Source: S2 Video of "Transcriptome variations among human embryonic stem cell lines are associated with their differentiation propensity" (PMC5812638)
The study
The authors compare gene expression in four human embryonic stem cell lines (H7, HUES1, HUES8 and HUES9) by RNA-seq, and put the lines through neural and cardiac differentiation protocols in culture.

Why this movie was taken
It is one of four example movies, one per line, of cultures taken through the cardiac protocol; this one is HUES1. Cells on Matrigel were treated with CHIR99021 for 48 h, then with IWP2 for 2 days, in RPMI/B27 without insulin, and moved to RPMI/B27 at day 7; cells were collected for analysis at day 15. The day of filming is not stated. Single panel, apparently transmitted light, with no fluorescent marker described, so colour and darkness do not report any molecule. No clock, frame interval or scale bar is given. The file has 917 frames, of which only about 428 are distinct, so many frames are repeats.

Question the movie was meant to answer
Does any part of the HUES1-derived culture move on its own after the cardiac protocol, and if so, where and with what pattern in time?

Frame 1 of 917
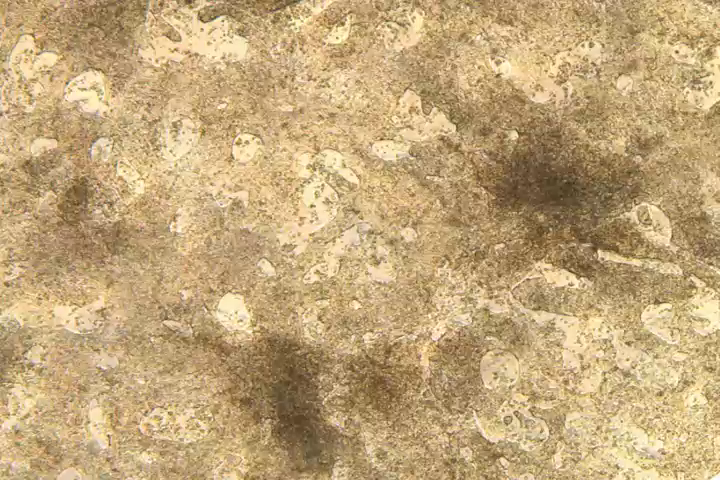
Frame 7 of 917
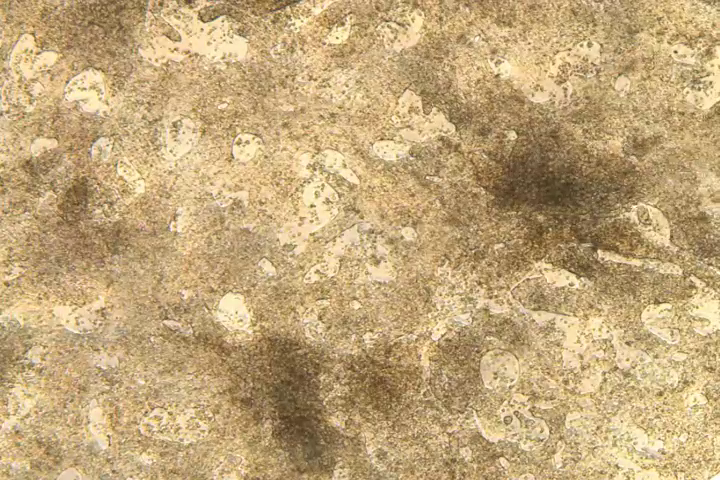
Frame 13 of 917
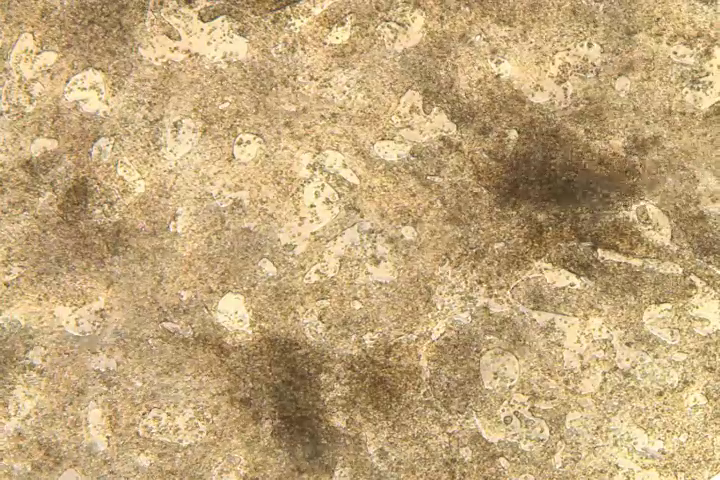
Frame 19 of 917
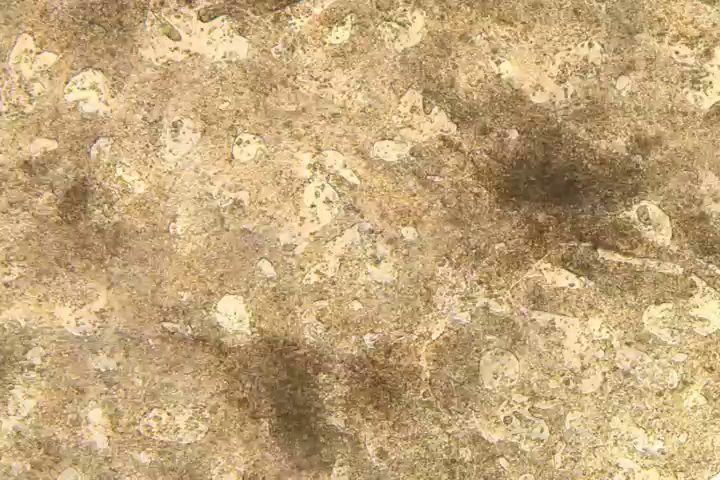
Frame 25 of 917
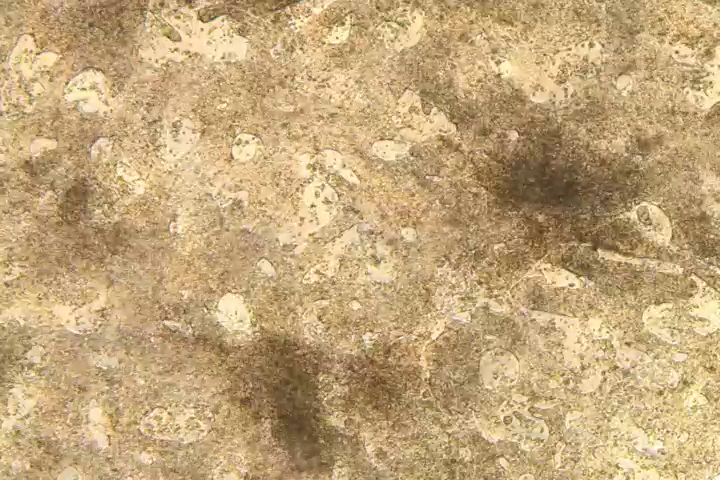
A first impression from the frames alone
One contraction wave takes about a whole beat interval to cross the field, so phase spans about a full cycle. Seen: measured delays run from 0 in the corner to about 8 frames (lower mound), 16 (inner flank), 22 (core) and 24 (outer margin), against a beat interval of 24.3 frames. Outer margin and far corner therefore shorten almost together in every beat. Known: coupled cardiomyocyte sheets usually activate in a small part of their cycle, and phase spread over a full cycle is one sign of re-entry. Inference: the wave is slow or winding, or it circulates with part of the loop out of view. A caution: a delay of one interval cannot be told from zero delay in a steady rhythm, so two phase-locked sources, one at each end, also remain possible. The orderly passage from inner flank to outer margin favours a single travelling wave.

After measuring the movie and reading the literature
Heartbeat delays span about one whole beat
In this one film of human stem-cell-derived heart cells, shortening comes later and later from one corner of the view to the other, by about a whole beat interval, but whether one unbroken wave carries it is not settled.

First, what did not work out. One unbroken wave between the two mounds was not demonstrated. When I predicted each block's second harmonic from its fundamental, a delayed twitch beat an elastic two-contractor mix in only 24% of 1,246 blocks in the gap, though in 66-94% in the other six bins. Neither model fitted well, and the elastic result depends on which sites are chosen. The attempt to fix absolute delay from natural rhythm fluctuations failed: the two halves of the film disagree. No electrical signal, scale or clock exists.

The observation itself is confirmed. The culture beats regularly every 24.2 file frames except in a sharply bounded still area at lower right. Local shortening is later and later from the lower-left corner: 7 frames at the lower mound, 14 at right-centre, 18.6 at the inner side of the right mound, 21 in its core, 22.6 at its outer margin. Sorted along the travel direction, 6,368 blocks give rising delays in 7 of 7 bins. The gradient is the same in 3 of 3 thirds of the film, and synthetic in-phase motion gives none. The folded beat shows a band of motion leaving at upper right as the next starts.

Against a clean wave: 5 of 12 sites have harmonics that disagree by 1.3-5.0 frames (7 agree within 0.9), one site is out of order per beat, every path has one or two small reversals and one path a 10-frame jump, and displacement phase gives 17-21 frames where shortening gives 29-30. The span is therefore about 0.7-1.2 beat.

I still favour a slow wave train (about 60%) because delays rise in the same direction within both mounds. Two or more phase-locked contractors with passive tissue between remain a serious rival (about 32%). Re-entry is possible but untested: no stable core is seen, and a focal source outside the view would look alike.

Of three other films, one (HUES8, also fast) shows a travelling pattern over roughly 0.7 cycle, less ordered. H7 is slow with about 5 frames of spread. HUES9 is slow with two timing groups about 10 frames apart. One film per line allows no claim about lines.

The paper reports only TNNT2 percentages and clumped contraction in HUES9; S6 Fig shows this field as a still. Spontaneous rotors in low-density hiPSC sheets are in print, as are re-entrant waves in hiPSC rings. This is an unreported example of a known kind. Whole-well voltage or calcium mapping with one extra stimulus would decide.

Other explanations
1. Two or more phase-locked contractors, with passive tissue pulled between them, about 32%. For: the gap test, harmonic disagreement in the gap, displacement phase smoother and shorter than shortening phase, and one beat of delay indistinguishable from zero. Against: delays rise in the same direction inside both mounds; the band is seen crossing. Natural rhythm fluctuations could not fix the absolute delay: best lag at the outer margin 30 frames for the whole film, 2 and -34 in its halves; at the outer edge 38, then 2 and -2.
2. Re-entry as driver (overlaps with the wave train), about 20%. For: span near one cycle, steady rhythm, a still area that could anchor a loop, a tilted source fit slightly better than radial (1113 v 1283, one more parameter). Against: no stable phase singularity in well-moving tissue; candidates shift with smoothing. A slow focal train fits too. The rate is unknown without a clock.
3. Near-simultaneous excitation with mechanical delay only, about 6%. Untested; no electrical signal. PMC7511828 and PMC9299844 show contraction timing departing from electrical timing.
4. Artefact, under 2%: the still area stays still and in-phase synthetic motion gives no delay.

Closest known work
Nearest: PMC10949974 (passages opened): hiPSC-CM sheets plated at lower density spontaneously form one or more rotors, one using the whole culture. Same: spontaneous waves in flat, gappy sheets. Differs: voltage mapping with a visible core; here contraction only, no core. Left as new: only that full-beat contraction delays can be measured in this undisturbed hESC differentiation dish.
PMC7070090 (passages opened): hiPSC-CM rings hold spontaneous re-entrant waves at about 2-4 Hz; rings without waves beat at about 0.2 Hz. Differs: ring, calcium imaging.
PMC7979785 (opened): most atrial hPSC tissues show continuous re-entry.
PMC4452796 (opened): rat monolayers, re-entry mapped; fast brightfield samples assumed re-entrant.
PMC7511828 (opened): excitation crosses hiPSC-CM sheets one way while contraction forms a synchronous movement from multiple sites. Differs: no full-beat delay.
PMC9299844 (opened): rigid dishes give multiphasic local contraction, a warning for the gap.
PMC7210299 (opened): heterogeneous layers, unstable fronts, possible re-entry.

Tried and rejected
Single-component displacement phase: sign-ambiguous and smeared. Singularity search: unstable with smoothing. Rhythm-fluctuation lags: halves conflict. Radial v spiral source: not decisive. SVD rank of the folded beat: two dominant modes, compatible with both models. Held-out second harmonic, twitch v elastic: against the wave in the gap, for it in most blocks elsewhere, poor absolute fit for both. Absolute speed: no scale or clock.

